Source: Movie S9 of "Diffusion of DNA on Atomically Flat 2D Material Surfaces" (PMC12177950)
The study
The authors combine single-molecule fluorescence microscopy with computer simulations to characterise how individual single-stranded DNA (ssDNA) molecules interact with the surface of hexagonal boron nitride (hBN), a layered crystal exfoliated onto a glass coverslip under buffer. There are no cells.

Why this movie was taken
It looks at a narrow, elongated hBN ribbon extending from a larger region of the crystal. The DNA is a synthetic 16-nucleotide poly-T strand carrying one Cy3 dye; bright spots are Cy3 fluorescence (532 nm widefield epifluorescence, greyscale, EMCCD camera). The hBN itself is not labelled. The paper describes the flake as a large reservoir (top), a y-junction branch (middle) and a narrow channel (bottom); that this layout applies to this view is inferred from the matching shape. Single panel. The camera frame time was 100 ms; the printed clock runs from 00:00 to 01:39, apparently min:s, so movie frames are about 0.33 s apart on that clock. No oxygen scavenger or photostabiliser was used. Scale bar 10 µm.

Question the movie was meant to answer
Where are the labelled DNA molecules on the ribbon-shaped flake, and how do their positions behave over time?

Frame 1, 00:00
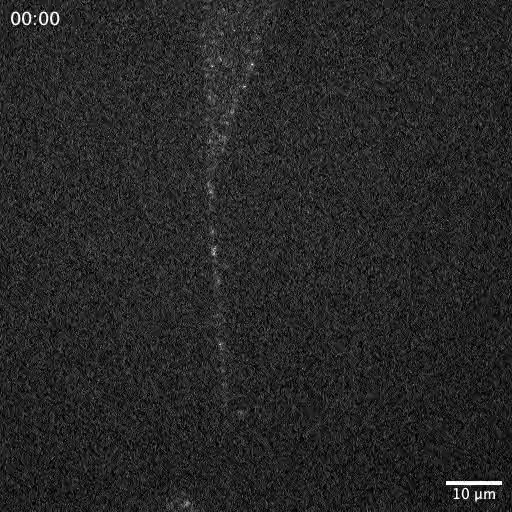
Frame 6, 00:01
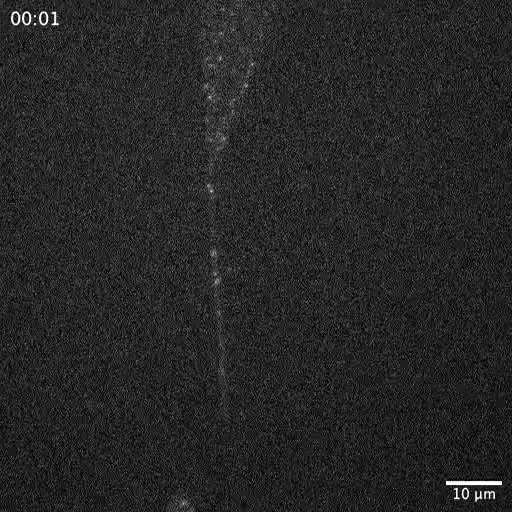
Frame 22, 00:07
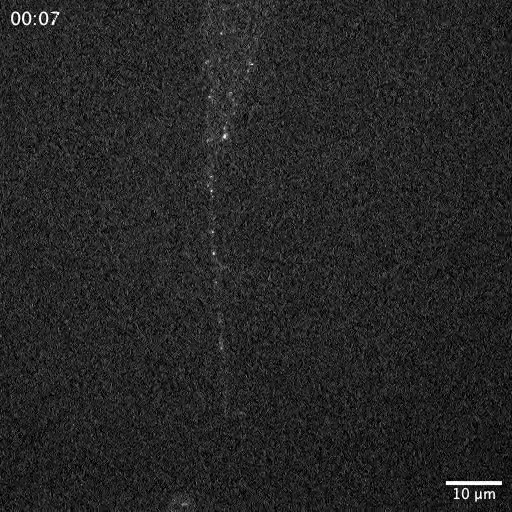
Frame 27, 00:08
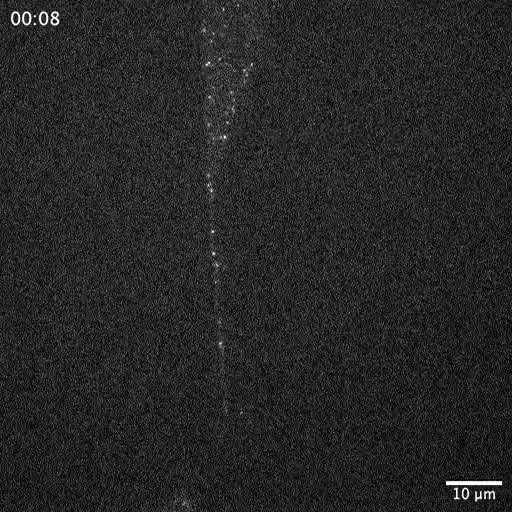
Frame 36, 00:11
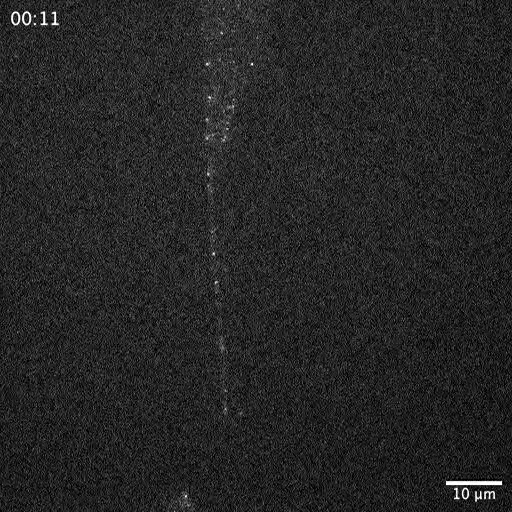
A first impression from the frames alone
Once the longest-held channel traps go dark they mostly stay dark, while other sites relight: dark strands may still block them. Seen: the mid-channel trap holds to 00:30, the neck trap from 00:17 to 00:52 and the 4 µm trap to 00:59. None then regains a comparable long hold, though the 4 µm position or a close neighbour lights for about a second at 01:07. The 12 µm site and slanting-margin pair relight repeatedly. If traps are permanent crystal defects fed by buffer, strong traps should refill. Inference: some losses may be dye bleaching on a strand that remains bound and occupies the trap, invisibly excluding others. Refilling would then help separate bleaching from unbinding, which the notes leave unresolved. Alternatives are that strong holding belongs to a particular strand or contaminant, or that capture is rare.

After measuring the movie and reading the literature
Long-held DNA spots go dark; blocking not needed
Four long-held DNA spots on a crystal ribbon do stay mostly dark after they vanish, but at least one is seen moving off its site and nearly half of all other sites also stay dark, so hidden DNA blocking the sites is possible but not needed.

The decisive tests, a second-colour strand or shuttered light, cannot be run on this movie. What follows asks only whether its pixels call for hidden strands blocking the traps.

The observation is largely right. All four named channel traps show long holds: the neck (frames 46-157), two sites 3-4 µm below it (to frames 178 and about 120) and mid-channel (to 92). None of the four is held comparably again. A late faint hold near the neck is 0.7 µm away, another site.

The explanation is not supported. At one of four traps, mid-channel, escape is seen: the site is bright through frame 92, dark at 93, and a spot appears 1 µm away, wanders until frame 139, and recrosses the old site without being held for long. Only 1% of random times give such an appearance. A second trap, y185, probably emptied this way, on faint detections. At the other two no escape was seen: the neck ends in one step and y191 is uninformative. There bleaching, desorption and blocking remain indistinguishable.

Is their darkness unusual? Over an equal 120-frame window the two traps with enough time left never relit, but neither did 13 of 29 other sites; two random sites would do the same 23% of the time. Long holds stayed dark in 5 of 9 cases, shorter ones in 10 of 22. None of three other ssDNA movies shows more darkness clearly tied to longer holds. Ordinary channel positions predict only 0.79 onsets at the three never-relit traps.

Some measurements lean the other way. Without equal windows, 6 of 10 very long holds never relit against 6 of 25 shorter ones (one-sided p 0.053). At the relight rate of shorter-held sites about 4.7 onsets would be expected at those three traps, and none came. But those onsets include blinking: at the 12 µm site most episodes coincide to a fraction of a pixel, with dim light between, and dye-labelled ssDNA on hBN is known to blink. Before the mid-channel escape a second spot approached and the site brightened, so a dark partner may have stayed; a similar brightness occurred in frames 1-12.

The source paper reports temporary trapping and does not follow refilling of single sites in what I read. I conclude ordinary transient trapping, rare recapture and dye photophysics; blocking stays a small, untested possibility.

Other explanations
1. A dark bleached strand still blocks the trap (about 10% at one or more of the four; open at the neck and 191, where no escape was seen). For: one-step neck loss with no refill for 144 frames; at 253 a second spot came up and frames 89-92 reached 2220, above any 4-frame run in frames 15-85 (maximum 1822), so one of two strands might have stayed dark; the returning spot was not re-held; zero refills against about 4.7 at the rate of shorter-held sites. Against: equal-window comparison shows no excess darkness; absent in three other movies; escape seen at 253. The brightness rise was also matched in frames 1-12 (2369), when the fitted spot was broader.
2. Blinking of one emitter explains part of the relighting elsewhere (about 60%, compatible with the main reading). For: overlapping positions and dim persistent light at 231; the off-ribbon spot at y412 flickers in place. Against: the 200-233 episode at 231 is displaced and has a neighbour.
3. Strong holding belongs to a particular strand or contaminant (about 10%). For: the neck spot is brighter than the other fitted ribbon spots (amplitude 238 against 179 or less). Against: held sites relight above shifted controls in all four movies, though blinking inflates this.
4. Drift, focus or detection artefact (under 3%).

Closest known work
Nearest: PMC12177950 (opened; source). Same system; reports temporary trapping, release and long anchoring. Left over: a per-site refill comparison, which here gives no clear effect.
PMC13195644 (passages opened): ATTO647N-ssDNA on hBN blinks with power-law off times and bleaches. Supports blinking; no trap refilling.
PMC10533396 (passages opened): the same hBN defect shows short and long activations, some over a minute. Organic solvent, no DNA.
PMC6321339 (passages opened): DNA-PAINT sites are lost by photo-induced damage. Similar loss of relighting, different chemistry and cause.

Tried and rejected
My earlier wording 'mostly ordinary escape' was too wide: escape is clear at 1 of 4 and probable at 1 more, so it was withdrawn. The automatic escape test at list end frames was too noisy; a rerun with visually set end frames separates 253, 185 and 282 (1% each) from 171 (0.10) and 191 (0.51). The main-movie control in a check failed (no valid control positions for an off-ribbon site) and was redone in a check: 35 sites, 68 onsets against 10.5. The unmatched long-hold trend disappears with an equal window, at the cost of dropping y185, which had only 123 frames left. Relight counts include blinking and overstate refilling.

